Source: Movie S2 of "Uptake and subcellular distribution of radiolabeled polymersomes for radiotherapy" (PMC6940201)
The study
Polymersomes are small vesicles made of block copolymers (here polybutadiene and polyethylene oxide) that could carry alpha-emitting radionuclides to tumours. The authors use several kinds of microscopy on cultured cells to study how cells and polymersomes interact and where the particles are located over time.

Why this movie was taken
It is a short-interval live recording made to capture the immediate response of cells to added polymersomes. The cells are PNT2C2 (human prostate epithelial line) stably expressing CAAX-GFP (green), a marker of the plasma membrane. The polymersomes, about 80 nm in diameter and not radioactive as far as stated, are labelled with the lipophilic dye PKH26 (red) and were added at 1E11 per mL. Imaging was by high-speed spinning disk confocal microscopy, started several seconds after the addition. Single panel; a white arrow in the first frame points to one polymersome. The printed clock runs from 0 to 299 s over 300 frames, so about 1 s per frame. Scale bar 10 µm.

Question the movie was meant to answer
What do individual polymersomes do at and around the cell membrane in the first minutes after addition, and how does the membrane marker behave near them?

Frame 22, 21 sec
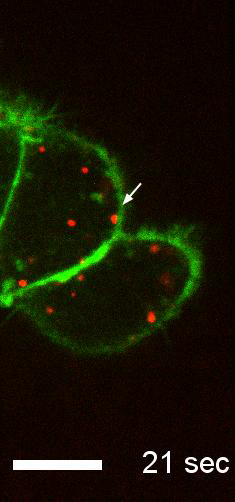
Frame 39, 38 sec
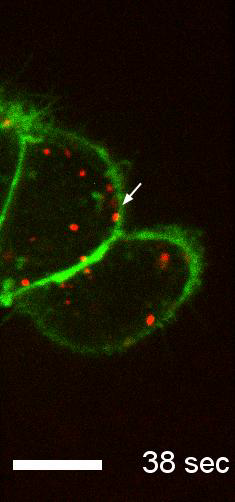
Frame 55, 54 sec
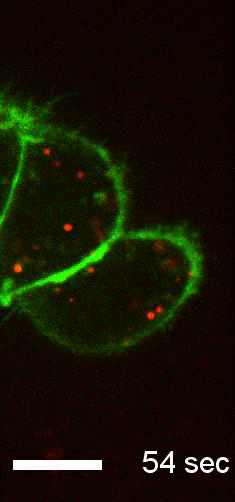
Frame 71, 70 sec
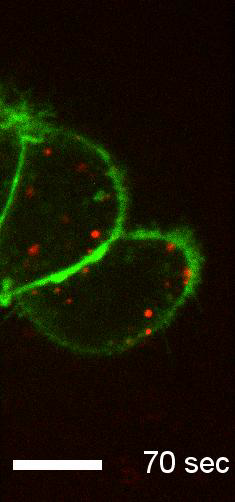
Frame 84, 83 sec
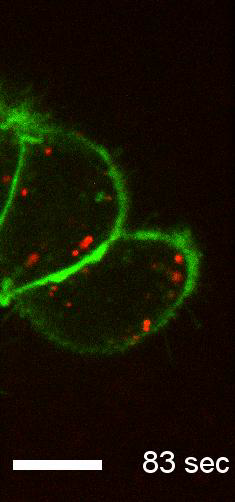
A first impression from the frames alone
Two carriers in neighbouring cells stay face to face across the contact and seem to slide along it together. Seen: from 21 s a spot on the contact line sits almost opposite a second spot just inside the lower cell. In the sampled close-ups (21, 25, 34, 38, 42, 51, 54, 59, 68, 70, 76 s) they stay roughly 1.5-2 µm apart. Both shift about 1 µm toward the outer end of the contact by 51-54 s, and by 76 s both are back near their earlier place. Both look dim around 51 s. The notes followed only the upper one. Inference: two endosomes in different cells could be held at one adhesion site with cortical actin on both sides, or the contact zone could slide or tilt as a unit and carry both. Independent tethering with chance agreement is possible because there are few samples.

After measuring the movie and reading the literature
Facing particles across a border: no linked motion
In one pair of dye-labelled particles facing each other across the border between two cells, both drifted the same way for about half a minute, but their second-by-second movements showed no detectable link, so the shared drift is most simply chance.

This is one pair in one film, without actin or cadherin markers or drug treatment, so a mechanical link could not be tested directly. What can be tested is whether the two spots move together.

Two red spots do face each other across the contact. The lower is there from the start; the upper appears at frames 19-23. For about 40 s they stay roughly 1.5-2.0 µm apart, and both drift outward until about frame 54. The first reader saw this correctly.

The slow trend agrees (r=0.89 in frames 22-60, 0.70 in 22-82), but one-second steps do not (0.01 in both), and three-second steps only weakly (0.12, 0.18). Of 12 five-second steps, 6 agree in sign: 5 of the first 7, 1 of the last 5. A fully coupled companion would score 0.61-0.95. Sharing only a quarter of the step variance would give about 0.5, and the one-second result is below that in over 99.9% of simulations.

The larger events also separate. The lower spot returns at frames 54-62 while the upper stays; the upper returns at 73-82 while the lower stays. Both tracks have a dim stretch where identity could swap, so this is less sure than the step result. The shared dimming is a short dip in one spot during a long fade in the other.

Some measurements point the other way. In frames 46-70 three-second steps correlate at 0.54, and slow displacement normal to the contact at 0.78. Random track pairs match the first, as a best window, in 28% of draws, and the second vanishes in one-second steps (-0.06). The 0.89 is matched by 1.2% of random pairs, or 7.7% once the window is also chosen as the best in the null. Suggestive, but within chance.

Sliding of the contact does not explain the outward drift: nearby membrane landmarks move at most about 0.17 µm along it, and the inner bulge moves the opposite way. In S3, 0 of 3 cross-contact pairs are coupled, though they are further apart.

The paper does not discuss the pair. Figure 3A is cropped to the upper cell. Run-and-rest motion and trap drift of early endosomes are known and would suffice, by inference.

Conclusion: facing position and early shared direction are seen; second-scale coupling and joint return are not. Cause and any slower link are untested. Parallel cortical flow remains possible at about 5%.

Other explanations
1. Shared slow drift without a lock, for example parallel cortical flow in both cells (about 0.06). For: r=0.89 in frames 22-60, and both reverse at frames 22-26. Against: best-window P=0.077; no membrane landmark moves with them; no flow marker.

2. Contact sliding or tilting as a unit, or stage drift (about 0.04). For: the contact drifts about 0.2 µm along its normal over frames 20-88, which may explain the slow shared normal motion. Against: landmarks near the pair move at most about 0.17 µm along the contact, and the left bulge moves 0.36 µm inward in frames 24-54 while the spots go 1.2-1.4 µm outward. The mid-landmark trace anticorrelates with both spots (-0.75 over 22-82), so it moves the opposite way and by far too little.

3. Tether across the junction, or one adhesion site with actin on both sides (about 0.03). For: facing for about 40 s. Against: offset not held, separate returns, step r near zero. Not directly tested.

4. Identity swaps. Possible in frames 66-74 (upper) and 50-53 (lower). They would weaken the claimed joint return further, and would also make my separate-return evidence less sure; the step result for 22-48 (r -0.11 at 1 s) does not depend on those frames.

5. Green bleed-through posing as a dim upper spot: contact red is about 0.2 of green. Matters in the faint phases, frames 12-19 and about 50-73.

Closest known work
Nearest opened: PMC3167862. GFP-Rab5 early endosomes in HeLaM and RPE cells make mostly short movements with runs and rests and occasional reversals. Same kind of single-particle motion; differs in cargo and in not looking at a contact.

PMC10939199 (opened): early endosomes move randomly between confined states, attributed to movement of the cytoskeletal trap itself. A possible ordinary cause of slow drift; single cells, no pairs.

PMC6940201 (source, opened): same film, no cross-contact pairs.

PMC2845098 (not opened, abstract): adherens junctions connect stress fibres of adjacent endothelial cells; about actin, not vesicles.

Left as new: only an unexplained shared drift in one pair, within chance. Two searches for synchronous endosomes in neighbouring cells returned no such report.

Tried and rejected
Repeated frames: none. First fitting script failed on a library argument; contact landmarks were then measured by width profile instead of patch registration. The first null included static bleed and printed-arrow tracks and was redone without them. Lagged correlation: no peak at zero lag; the high value at -15 s (0.81 for 10-s displacements) rests on few independent samples and was not pursued. Global focus slip as cause of dimming: rejected. The most step-correlated automatic pairs (0.57-0.68) lie far apart, so chance alone reaches the 0.54 seen in frames 46-70, confirmed by the best-window null (P=0.28). An independent automatic linker on frames 20-106 gave position r 0.20 and 3-s step r 0.26 for the same pair.

